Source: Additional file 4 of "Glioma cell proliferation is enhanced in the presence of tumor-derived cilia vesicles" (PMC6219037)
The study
The authors made patient-derived human glioblastoma cell lines that stably carry a fluorescent tag in their primary cilia, filmed the cilia in living, proliferating cultures, and tested how cilia may influence tumour cell growth.

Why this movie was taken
It is one of a series of overnight recordings describing the shape and behaviour of tumour cell cilia. The cells are clone D4 of the L0 line, made by piggyBac insertion of full-length mouse Arl13b fused to GFP; no drug treatment is stated. Arl13b:GFP (green) marks primary cilia. DRAQ5, a DNA dye, labels nuclei (the red channel, judging from the frames). Adherent cells in a glass-bottom dish were kept at 37 °C and 5% CO2 and imaged by epifluorescence with a 40× air objective. Single panel, one image every 5 min for 22.25 h; exposures 300 ms (EGFP) and 20 ms (DRAQ5). No clock or scale bar is given. The caption directs attention to two cilia at bottom right.

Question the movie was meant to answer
How do the position, shape and length of cilia on neighbouring tumour cells change over time, if at all?

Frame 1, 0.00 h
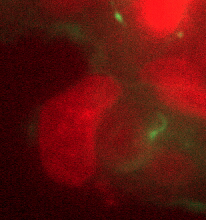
These are glioblastoma cells from a patient's tumour, some of which still build a primary cilium: a single microtubule-based projection grown from the mother centriole. Arl13b, a small GTPase anchored in the ciliary membrane, supports ciliary structure and signalling such as Hedgehog. Its GFP fusion outlines the cilium, although extra Arl13b also lengthens glioma cilia, including in the L0 line (PMC10571910). Cilia usually form in G0/G1 and are lost before mitosis, when the centrioles serve the spindle poles, so following them overnight tests how stable they are in growing, moving tumour cells.

At the start, at least two cells appear ciliated. One cilium, beside the large indented nucleus, bends into a hook roughly a third as long as that nucleus, with Arl13b concentrated at one end; whether that end is base or tip cannot yet be told. It lies above dim, out-of-focus nuclei, so cells overlap here and its owner is uncertain. A shorter, straighter one lies near the brightest nucleus. Fainter Arl13b:GFP along curved cell borders is probably fusion protein in the plasma membrane, or out-of-focus cilia. The indented nucleus looks interphase, without condensed chromosomes. The intensely DRAQ5-stained one could belong to a rounded, mitotic or dying cell, but its saturated signal hides the chromatin. A small Arl13b:GFP spot beside it sits on a curved cell border and has no DRAQ5 contrast of its own, so it may be a short or end-on cilium, or a membrane vesicle.

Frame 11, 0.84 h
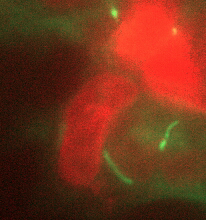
Two neighbouring cilia keep roughly the same projected length while changing shape and orientation. One of the faint curved borders noted at the start is in fact a second cilium, then out of focus: by 0.17 h it is sharp, so its appearance is not growth. It then swings by about 60-70° over some 40 minutes, staying gently curved, until one end lies beside the indented nucleus. The hooked cilium unbends into a shallow S, with its Arl13b-rich end always on the same side, suggesting a stable asymmetry, though base and tip remain unresolved.

Such slow reorientation does not resemble the rapid beating of motile cilia. It probably reflects movement of the centriole or cell body, or pushing by neighbours. Consistent with this, the indented nucleus narrows and shifts toward the cilia late in the interval, when both cilia move the same way. The outline of the intensely DRAQ5-stained region advances and retreats, without resolved chromosomes to indicate division.

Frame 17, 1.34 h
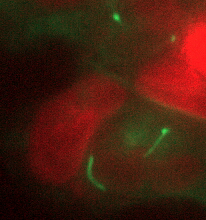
Both cilia keep flexing and tilting without lasting loss of length. The cilium beside the indented nucleus briefly shortens by about a third in projection at 1.09 h, with a bright dot at its nuclear end, then regains its length by 1.34 h as a bent rod. Such quick recovery fits part of the shaft tipping toward the optical axis better than disassembly and regrowth. The nucleus meanwhile broadens and shifts away, and this cilium moves with it. That need not mean a shared cell: the cilium lies along the rounded, Arl13b:GFP-lined rim of a neighbouring cell body, above dim nuclei, and that rim is pressed against the indented nucleus.

In its neighbour, the Arl13b:GFP-rich spot travels from one end to the other, mostly between 1.17 and 1.34 h. This corrects my "stable asymmetry": the spot cannot mark base or tip. It may be a fold or upturned segment moving along the shaft, or membrane cargo or a bulge.

The intensely DRAQ5-stained body moves aside, uncovering a dimmer, probably separate nucleus. Its changing outline therefore partly reflects a compact, mobile cell, mitotic or dying, overlying another.

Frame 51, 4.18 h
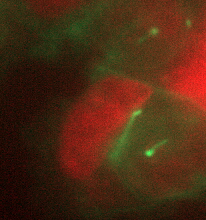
The cilium beside the indented nucleus behaves as a flexible, tethered filament. It folds into a hairpin by 2.26 h, arches across to its neighbour by about 2.5 h, then draws back and lies along the nuclear edge by 4.18 h. A diffuse Arl13b:GFP patch, which lay between the two cilia at 1.3 h, reaches this cilium's nuclear end by about 2.0 h and stays there while the other end sweeps. The nuclear end is therefore probably the base, and the patch perhaps a Golgi or endosomal pool beside the centriole. The visible line is now about 1.5 times as long as at 1.34 h. Its blurred part merges with the patch and with the Arl13b:GFP-lined cell border, so true growth is uncertain.

From about 2.5 to 2.9 h the two cilia meet in projection, then separate without visible lasting attachment; physical contact is unproven.

In the neighbour, the Arl13b:GFP-rich spot runs back to the opposite end between 1.51 and 1.67 h, moves briefly to mid-shaft, and stays near that end from about 2.0 h. This weakens the upturned-end idea and favours a bulge, local fold or accumulated cargo. Taking about ten minutes, the main shift is far slower than intraflagellar transport, which at about 0.45 µm/s (PMC4171540) crosses a cilium of several micrometres in seconds.

The nucleus loses its indentation, probably as the cell changes shape.

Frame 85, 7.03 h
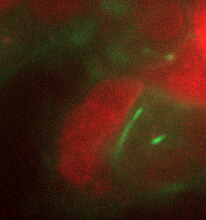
The two neighbouring cilia now behave differently. The long one stops sweeping and lies along the nuclear edge for almost three hours. Its small terminal hook straightens by 4.3 h, but its free end goes on kinking at intervals until about 6.6 h, so the shaft stays flexible. Its nuclear end sharpens by 7.03 h as the diffuse Arl13b:GFP patch there fades, so the cilium probably flattens into the focal plane.

The neighbour shortens in projection. Its bulb curls back on the shaft at 4.85 h, and by about 5.7 h it has become a short rod, which foreshortens to one bright dot at 6.52 h. By 7.03 h it is a rod again, still only about 60% of its 4.18 h length. Recovery from the dot within half an hour shows tipping toward the optical axis, but the visible shortening has already lasted more than an hour. Its total Arl13b:GFP falls by only about a fifth, which fits a steep or folded shaft, or retraction with membrane gathered in the bulb, better than loss of most of the cilium. The curled end also shows that folding can make an Arl13b:GFP-rich spot, so I weakened the upturned-segment idea too soon.

In the adjoining cell, a spot with a faint tail, probably a third cilium, pivots and shifts toward this pair. The intensely DRAQ5-stained body sweeps across it and withdraws, leaving it intact, so the body probably lies at another level.

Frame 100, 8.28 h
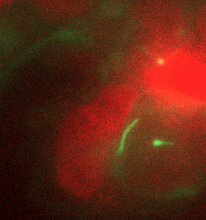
The long cilium becomes mobile again at one end while the other stays by the nucleus. Its free end bends away from the nuclear edge by 7.44 h, is nearly straight by 7.86 h and bends again by 8.28 h. The sharply visible part loses about a quarter of its length, but a faint, blurred continuation persists at the nuclear end, so tilt out of focus explains this better than resorption.

Its neighbour turns by about 25-30° and lengthens by roughly a third in projection, as a thin shaft emerges from an Arl13b:GFP-rich bulb facing the long cilium. This fits a tilted shaft flattening back into focus; redistributed membrane cargo or some real growth also remains possible.

The third structure keeps its bulb and pivoting tail, strengthening its identity as a cilium. The similar form suggests that uneven Arl13b:GFP is common here, perhaps through overexpression. The intensely DRAQ5-stained body repeatedly advances and retreats, reaching the bulb at 8.28 h without visibly displacing it sharply.

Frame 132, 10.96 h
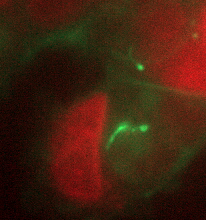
The long cilium bends toward its neighbour again while the cells around it begin to turn. The indented nucleus swings its long axis by about 25-30° over the interval, withdraws its upper lobe and flattens on the ciliary side, perhaps pressed by the adjoining cell. The long cilium's nuclear end follows the retreating nuclear edge; two cells pressed together would move this way, so it does not show that they share a cell. The cilium keeps most of its length until 9.62 h, then shows about a third less at 10.04 h as Arl13b:GFP brightens at its free end. By 10.96 h that end has arched over, partly restoring visible length, so tipping or folding fits better than resorption.

The neighbour alternates between an even rod and a bulb with a tail. At 10.96 h its bulb lies on the far side, with a small bead between the cilia. The bead could belong to either; fusion or exchange of membrane is unproven.

The third cilium drifts slowly and its tail curves. Its bulb loses its apparent DRAQ5 signal once the intensely stained body withdraws, so that was overlap, and it survives repeated passes intact.

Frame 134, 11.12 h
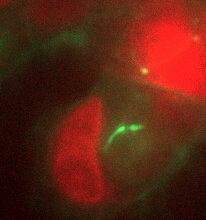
The paired cilia stay separate while the shape and labelling of the neighbour change within minutes. By 11.04 h the neighbour's Arl13b:GFP-rich bulb lies closer to the long cilium, with a tapered tail on its far side instead of a bead on its near side. Its overall span hardly changes, so the bead was probably this cilium's own near end and need not imply membrane exchange. A rolling or tilting shaft, or shifting cargo, could reverse its profile; growth is unnecessary.

By 11.12 h both cilia shift together with the adjacent nuclear edge, and a narrow gap persists between them. Movement of the underlying cell bodies probably carries them. The nucleus, flat at 10.96 h, becomes concave on its ciliary side again, showing that it is readily deformed.

The intensely DRAQ5-stained body advances to the third cilium's bulb by 11.12 h. This cilium shifts slightly away from the pair but keeps its bulb and faint tail.

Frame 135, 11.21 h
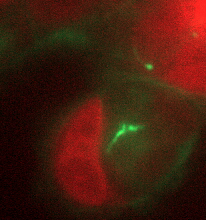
The paired cilia close the gap that separated them at 11.12 h and now meet in projection, as they did at 2.76 h. The long cilium straightens along most of its shaft, while a short spur appears at its free end beside the neighbour's Arl13b:GFP-rich bulb, giving a small fork. A primary cilium does not normally branch, so the spur is more likely a sharply bent tip or an overlapping part of the neighbour. Contact remains possible, but adhesion or fusion cannot be inferred from one frame. The neighbour's bulb and tapered tail barely move.

The nucleus becomes more concave as its lower lobe shifts toward the cilia, and the long cilium's nuclear end shifts the same way, again suggesting that the cell body carries its base.

The intensely DRAQ5-stained body withdraws within five minutes. The third cilium's bulb moves a short way after it, while its thin, curved tail extends on the opposite side. Gentle drag or a shift in its own cell could explain this; the cilium itself again survives intact.

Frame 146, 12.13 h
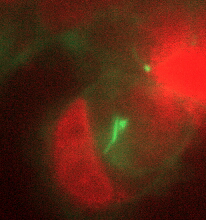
The paired cilia stay joined in projection through most of this interval, longer than any overlap noted before, while each keeps pivoting. At 11.38 h the long cilium runs straight past the junction and ends in an Arl13b:GFP-rich bead, so the spur at 11.21 h was most likely its own tip. The bead later merges with the bright junction and is not seen to detach. By 11.96 h the main bright spot sits partway down the shaft, where the neighbour crosses. The neighbour then foreshortens into a compact, wedge-shaped bulb by 12.13 h, probably as it tips or folds. The lasting association makes contact more plausible, but cilia at different depths could overlap likewise.

The long cilium grows more upright as the nucleus loses its concavity and tilts further, its upper lobe receding. Its nuclear end stays nearby, so nucleus and cilium turn the same way, whether they share a cell or belong to two cells moving as one.

The intensely DRAQ5-stained body advances to the third cilium's bulb, which drifts slightly toward the pair with its tail intact.

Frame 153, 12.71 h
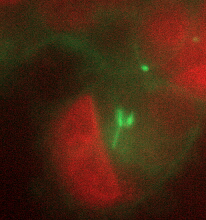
The paired cilia begin to spread apart but stay linked in projection. The neighbour's Arl13b:GFP-rich bulb opens away from the long cilium's upper shaft by 12.21 h, making a Y. By 12.71 h the gap is wider and only a short, dimmer bridge joins the bulb to the middle of that shaft. The bridge is probably the neighbour's tail crossing the shaft or ending beside it. Its persistence for over half an hour while both pivot strengthens the case for contact, but does not show adhesion or fusion.

The long cilium keeps about the same span. Its upper half looks broader and brighter than its thin lower half, perhaps through folding, tilt or uneven Arl13b:GFP. Its nuclear end moves with the advancing nuclear edge, as mechanically coupled structures would, in one cell or two.

The intensely DRAQ5-stained body advances and withdraws twice, exposing dimmer nuclei and a faint Arl13b:GFP-lined cell border. The third cilium's bulb hardly moves while its tail becomes more upright, so any drag is weak.

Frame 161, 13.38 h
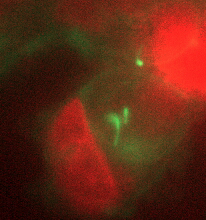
The paired cilia come apart, ending an association in projection of about two hours. The neighbour's Arl13b:GFP-rich bulb moves nearer and farther until 13.13 h; between 13.30 and 13.38 h it turns into an upright, more even rod with a narrow gap beside it. So any contact was reversible, and nothing suggests fusion. The rod-to-bulb switching again fits tilt or folding better than growth. From 13.13 h the long cilium's free end bends toward the nucleus, forming a blurred hook that accounts for its shorter span.

The nuclear edge recedes while the cilium's lower end moves slightly the other way. The centriole may shift independently of that nucleus, or the cilium may belong to the overlapping cell with the dim nucleus, whose Arl13b:GFP-lined border now shows. Diffuse Arl13b:GFP near that lower end resembles the patch seen at this cilium's base earlier, and may be an internal membrane pool beside the centriole.

The intensely DRAQ5-stained body surges to the third cilium within five minutes; the cilium, its tail foreshortened, drifts slightly but survives.

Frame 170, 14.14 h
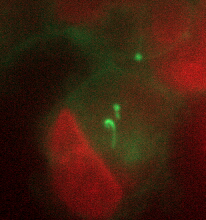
The paired cilia stay separate for most of this interval, while the long one curls its free end into a tight crook. Its blurred hook of 13.38 h sharpens by 14.05 h, with Arl13b:GFP brightest at the bend, so the free end was probably tilted rather than resorbed. The neighbour swings in close at 13.55-13.63 h, bends at 13.72 h, then settles as a bulb with a beaded tail. This brief return again looks like reversible proximity.

The nucleus goes on turning, withdrawing its upper tip and extending its lower lobe, but the long cilium's lower end barely moves, which argues against a shared cell. That end stays beside the diffuse Arl13b:GFP patch, perhaps a Golgi or endosomal pool near the centriole. Faint cell borders suggest both cilia lie over the cell with the dim nucleus, although overlapping cells keep ownership uncertain.

The intensely DRAQ5-stained body withdraws by 13.55 h. The third cilium keeps its tail and drifts slightly; its bulb dims and blurs, more likely from defocus than Arl13b loss.

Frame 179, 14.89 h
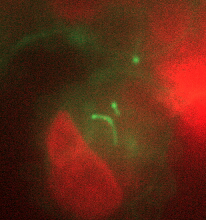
The long cilium uncurls while its lower end stays nearly in place, as expected of a filament anchored there by its basal body. Its tight crook opens into an arch by 14.39-14.55 h and a broad bend by 14.64 h, with the free end reaching toward the nucleus. The bright Arl13b:GFP at the bend evens out along the exposed shaft, so that brightness was probably folded membrane rather than concentrated cargo. The slightly greater visible length fits unfolding without growth.

The neighbour's bulb opens at 14.72 h into a short arm pointing toward the long cilium, then becomes a bulb again by 14.89 h. This strengthens the idea that the bulb is a steep or bent segment seen partly end-on.

The diffuse Arl13b:GFP patch shifts the same way as the long cilium's lower end, consistent with a pool near its base. The intensely DRAQ5-stained material advances from two sides and merges by 14.89 h, perhaps from more than one cell. The third cilium's bulb dims, then sharpens again, supporting defocus over Arl13b loss.

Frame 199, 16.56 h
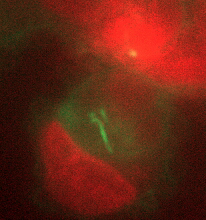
The neighbour appears to shed its Arl13b:GFP-rich bulb, the clearest sign of membrane loss so far. The bulb turns aside at 15.14 h, stands off on a thin neck at 15.22 h, and at 15.31 h a compact spot lies well beyond the end of the remaining stub. That spot drifts and fades by about 15.7 h. A second spot lies beside the stub, joined or close to it, from 15.81 to 16.23 h; it may be the same vesicle, or a tilted end. By 16.56 h the neighbour is a short, even rod almost parallel to the long cilium, and its Arl13b:GFP has fallen to about half its 14.9 h level while the long cilium's is little changed. Excision of the tip fits best, although defocus of a steep end remains possible. Other cells release swollen ciliary tips by actin-dependent fission, leaving a shorter cilium (PMC8789910).

The long cilium refolds and extends while its lower end stays sharply visible, as expected of a flexible shaft with an anchored base. Its arch tightens into a crook with an Arl13b:GFP-bright tip at 15.47-15.73 h and opens by 15.98 h. Only a straight rod shows at 16.31 h, yet the bent free end is back by 16.56 h, so that segment probably left focus.

Both cilia shift toward the nucleus, whose ciliary side turns concave as its lower lobe extends and the nucleus keeps turning. Arl13b:GFP brightens along the cell border beside its upper tip. The intensely DRAQ5-stained body overlaps the third cilium's bulb by 16.56 h; the bulb persists.

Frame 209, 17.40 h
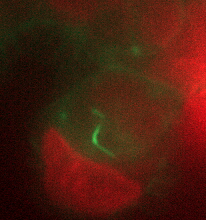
A compact Arl13b:GFP spot leaves the ciliary tips and moves away. At 16.65 h it sits beside the long cilium's hooked end and the neighbour's tip; by 16.73 h it is separate, and by 16.90 h it has reached the edge of the diffuse Arl13b:GFP patch near the cell border. It is lost against that patch for about fifteen minutes, then a similar spot stands out there from 17.23 to 17.40 h as the patch fades. A released ciliary vesicle fits this path best. Its source is unclear: the hook vanishes as it appears, but the long cilium's total Arl13b:GFP hardly changes, so the spot may instead be the bulb shed by the neighbour earlier. A tilted tip or an unrelated vesicle is not excluded.

The long cilium kinks at mid-shaft while its lower end barely moves, again behaving as a flexible shaft anchored at its base. The rod bends gradually, then sharply between 17.15 and 17.23 h, with Arl13b:GFP brightest at the bend and the free half leaning away from the nucleus. The neighbour, now persistently dim, swings past its free end and turns obliquely across it, probably without lasting contact.

The intensely DRAQ5-stained body retreats from the third cilium, whose bulb persists almost in place. The Arl13b:GFP-lined border around the dim nucleus becomes clearer.

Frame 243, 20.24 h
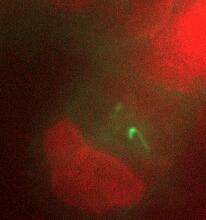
The long cilium keeps a nearly constant visible contour while being reshaped, which is bending without detectable net growth or resorption. Its kink opens by 17.57 h into a straight rod along the nuclear edge; from 19.32 h it arches, then is tightly folded by 19.8-20.24 h. Its free half stays Arl13b:GFP-rich even when straight, so folding alone does not explain its brightness; uneven Arl13b or focus may contribute.

The turning of these cells now reverses. The nuclear axis reaches its furthest point near 18.7 h, over 100° from its direction in the first hours, then swings back by about 15° by 20.24 h; the long cilium turns and reverses with it. Its anchored end, however, shifts sideways with the extending nuclear lobe until 18.82 h and then stays there as the lobe retracts, which argues against a shared cell. Two closely pressed cells turning together would explain both. The neighbour, still dim after losing its bulb, rotates roughly 90° by 18.82 h and later drifts the same way, so the cell with the dim nucleus may carry both cilia.

The drifting Arl13b:GFP spot is last seen at 17.57 h, so its fate is unresolved. The third cilium dims and shifts away from the pair from 18.82 h and is undetectable from 19.32 h; this movement with blurring makes departure from the focal plane more likely than disassembly, which is not excluded.

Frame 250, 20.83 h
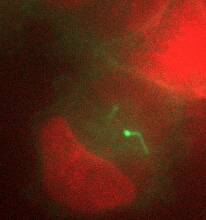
The long cilium swings its folded free half round while its shaft stays planted, again moving as a flexible filament anchored at its base. The hook of 20.24 h collapses to a bright dot at the end of a straight rod by 20.33 h. By 20.49 h it has reopened, and by 20.83 h it forms a sharp elbow with an Arl13b:GFP-rich bead at its free end. The full contour is about the same before and after, so the dot was probably the free half seen end-on. The bead may likewise be an upturned tip, or a bulge or accumulated cargo.

The nucleus retracts its lower lobe and hollows on its ciliary side, while the cilium's anchored end moves much less, again arguing against a shared cell. The neighbour stays short and dim, drifting only slightly.

The intensely DRAQ5-stained glow weakens by 20.66-20.74 h, yet the third cilium remains undetectable. This makes masking less likely; defocus, departure from view or disassembly remain. The glow surges back by 20.83 h.

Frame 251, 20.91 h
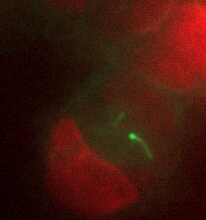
The long cilium relaxes its sharp elbow into a smooth arc within five minutes, as expected of a bent, elastic shaft whose load has eased. Its Arl13b:GFP-rich bead stays at the free end, and its visible contour is at most about a tenth shorter, too small a difference to distinguish resorption from tilt. A bead that survives this change of shape fits a local bulge, cargo accumulation or upturned tip equally well.

The neighbour keeps its length and angle. Both cilia, the nucleus and the Arl13b:GFP-lined border shift in roughly the same direction by similar amounts, so the cells may have been carried together; a small stage shift would look the same, and the joint movement says little about which cell owns which cilium.

The intensely DRAQ5-stained glow retreats again and is largely unsaturated. The third cilium still shows no distinct bulb or tail, which further weakens masking. A faint, diffuse Arl13b:GFP patch just beyond the border could be that cilium out of focus, or simply membrane.

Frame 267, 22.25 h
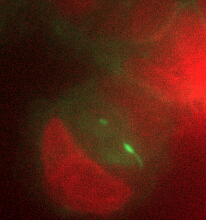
The two cilia end the recording intact and separate. The long one keeps flexing its Arl13b:GFP-rich free half: it is nearly straight at 21.58 h, arches into a hook at 22.00 h and by 22.25 h is a tapered bulb on a thin shaft. It shows its full contour at 22.00 h, so its roughly one-fifth shorter appearance fifteen minutes later fits tilt or folding better than resorption.

The neighbour pivots gradually by about 80° toward the long cilium's orientation, and by 22.25 h its visible length is roughly 40% less. Foreshortening has reversed here before, but the recording ends too soon to exclude true shortening.

The diffuse Arl13b:GFP patch brightens between the cilia and the nucleus by 21.58 h, perhaps as a Golgi or endosomal pool comes into focus. Both cilia and the nucleus drift the same way; the nucleus stays concave toward the cilia, its axis now steady, and does not condense for division. A faint, compact Arl13b:GFP spot appears from about 21.4 h near where the third cilium was last sharply seen. It may be that cilium returning toward focus or an unrelated vesicle, so the third cilium's fate stays unresolved.

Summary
These glioblastoma cells carry primary cilia, microtubule-based projections whose Arl13b:GFP-labelled membrane can support signalling. The paired cilia persist throughout, bending and pivoting over minutes to hours. The longer cilium folds by 2.26 h, lies along a nuclear edge from about 4.18 to 7.03 h, then repeatedly arches, kinks and hooks while its lower end moves less, as expected of a flexible shaft anchored by a basal body. Its neighbour alternates between an even rod and a bulb with a tail, and appears to lose the bulb at about 15.2-15.3 h. The pair overlap from about 2.5 to 2.9 h and from 11.21 to about 13.3 h, then separate without visible fusion. The crowded cells also turn: the indented nucleus swings by over 100°, mostly between 8 and 18.7 h, then back by about 30°, and the long cilium's average direction follows. Cell movement therefore probably drives much of the slow reorientation; no beating is apparent at this frame rate. The cilia lie over a rounded, Arl13b:GFP-lined body with dim nuclei, pressed against the indented nucleus, so that body probably carries them. A third cilium shifts, blurs and is undetectable from 19.32 h; a faint spot appears near its place from about 21.4 h. The intensely DRAQ5-stained body persists for 22 h without resolved chromosomes, which fits a dead or dying, loosely attached cell better than mitosis. No ciliated cell is seen to divide.

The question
Position, orientation and shape clearly change: the pair is separated at 8.28 h, Y-shaped at 12.71 h, nearly parallel at 16.56 h and apart again at 22.25 h. Length differs between the two. The long cilium's apparent losses reverse within minutes to an hour, which favours tilt, folding or defocus over resorption and regrowth; its extra length at 4-7 h includes a blurred part that merges with the cell border. The neighbour's visible length falls from 3.4 h to about half by 5.7 h and never recovers. Its total Arl13b:GFP stays largely intact until about 11 h, so that first change could be retraction or a lasting steep pose. From about 15 h its Arl13b:GFP halves and stays low while the long cilium's does not, which supports real loss of membrane from its tip. Single-plane images cannot measure true length, and identities through the long overlap are inferred by continuity between frames.

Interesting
1. The neighbour's Arl13b:GFP-rich bulb necks off at 15.14-15.31 h, and a spot leaves the tips at 16.65-16.73 h and drifts to the cell border. Together these suggest ciliary vesicle release, perhaps by the actin-dependent fission known in other cells (PMC8789910); Arl13b:GFP expression in L0 cells has been linked with long cilia and tip excision (PMC10571910). Lasting signal loss is certain, excision likely, and whether the two spots are one vesicle unknown. Fast three-dimensional imaging with an axonemal marker, and endogenously tagged Arl13b, would test release and the role of overexpression.

2. Both cilia lie within the same faint Arl13b:GFP-lined border, over two dim nuclear profiles (0.59, 17.5-18.3 h). A binucleate, biciliated cell after failed division would fit, as would two overlapping cells. The indented nucleus cups this rounded body, and both turn together. A crescent-shaped outer nucleus is typical of entosis, in which one cell lies inside another (PMC10907354), but simple pressing between neighbours looks similar. Confidence is low. Membrane, centriole and nuclear labels in three dimensions would separate these.

3. The paired cilia stay associated in projection for about two hours, then separate. In other cells, cilia form adhesive pairs lasting two to over twenty hours (PMC3541542), so reversible contact is plausible, perhaps allowing communication. The association is clear, physical contact unproven. Differently labelled ciliary membranes, filmed in three dimensions and followed by electron microscopy, would test contact and membrane transfer.

